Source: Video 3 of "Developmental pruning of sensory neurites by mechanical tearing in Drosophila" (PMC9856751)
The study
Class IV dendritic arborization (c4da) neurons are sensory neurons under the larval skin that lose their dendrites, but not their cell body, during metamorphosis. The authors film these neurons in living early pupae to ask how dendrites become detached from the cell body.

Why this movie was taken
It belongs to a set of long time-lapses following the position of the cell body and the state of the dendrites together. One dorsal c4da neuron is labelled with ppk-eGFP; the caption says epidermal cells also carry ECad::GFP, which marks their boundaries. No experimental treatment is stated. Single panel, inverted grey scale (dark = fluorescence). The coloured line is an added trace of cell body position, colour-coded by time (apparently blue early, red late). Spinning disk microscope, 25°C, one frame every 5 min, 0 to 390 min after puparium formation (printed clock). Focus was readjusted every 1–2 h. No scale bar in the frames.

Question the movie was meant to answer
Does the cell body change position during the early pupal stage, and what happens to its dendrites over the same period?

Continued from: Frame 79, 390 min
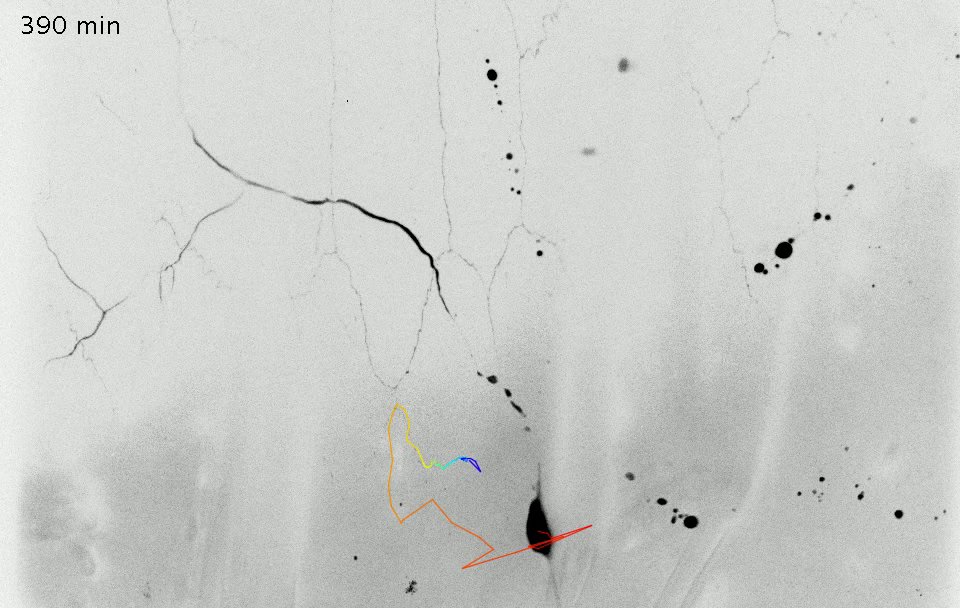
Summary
The c4da neuron prunes by weakening its proximal dendrites to beaded threads, which then part, while soma and probable axon stay joined. At 0 min the arbor is continuous. The soma makes a brief diagonal excursion by 5 min, returns by 15 min, and then nearly stops. By 105 min GFP-filled swellings beside thin segments mark the dendrite bases, probably early cytoskeletal failure. Between about 130 and 160 min several proximal dendrites bead or lose visible continuity during or just after a modest sideways soma drift. Several gaps are not final: the long primary dendrite's base shows a beaded strand at 165–175 min, none at 210 min, a fine strand at 240–250 min and a thick refilled segment by 290 min. The lateral dendrite thins to a thread near 245 min, its arch beads by 265 min and its thick branch beside the axon by 270 min. From about 265 min, soma and dendrites swing together past fixed background, so most of this motion is tissue sliding. During the swing at 290–315 min the last faint link to the right-hand fork disappears and the long dendrite's outer part separates from its soma-side piece. By 390 min most isolated primary branches are round bodies, except that smooth outer part.

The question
Yes, the cell body changes position, and over the same period its dendrites detach and mostly fragment. The movie answers this descriptive question clearly: compare 0, 105, 160, 245, 290, 315 and 390 min, with the trace. It answers only partly whether the two are linked. The drift between 105 and 155 min, about a quarter of a soma length, accompanies the first failures, but the failing paths lengthen by at most about 3%. Swellings appear earlier, which argues for local weakening. The large excursions after 265 min come too late for those failures, yet they coincide with the final separations near 310–315 min, so pulling on already weakened threads is plausible. In the authors' companion movie with a marked epidermal junction (Video 4), the soma drifts for hours while that junction and a dendrite branch point hardly move; all three shift together only from about 420 min. Real soma displacement relative to the epidermis therefore occurs in another neuron, but with no readable epidermal boundaries here it cannot be separated from tissue movement, nor cause from coincidence.

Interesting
First, proximal threads fade and refill with GFP. A gap in a cytoplasmic label is therefore not proof of severing; the neuron may keep a membrane tether for an hour or more after the apparent break. The reappearance is clear, though focus may contribute to it. A membrane marker, or photobleaching one side of the gap, would test it.

Second, isolated branches fragment at different times. The outer part of the long dendrite is still smooth at 390 min, at least 75 min after it visibly parted from its soma-side piece, while branches beside it are droplets. Local microtubule stability, caspase activity or adhesion could differ. I am confident of the asynchrony, not its cause; microtubule and caspase reporters imaged branch by branch would test it. Some fine terminals also outlast thick dendrites, although some may belong to neighbouring c4da neurons.

Third, large sliding past fixed background begins at about 265–300 min, earlier than in the companion movie. It may reflect the epidermis freeing itself from the pupal case. Whole-animal muscle movement is a less obvious driver, because animals are reported to stop moving soon after pupariation until pupal ecdysis at about 12 h [PMC8331185]; pressure or internal tissue movement is another possibility. The sliding is fairly certain, its cause is a guess. Imaging cuticle, epidermis and muscle together, and blocking contraction, would test it.

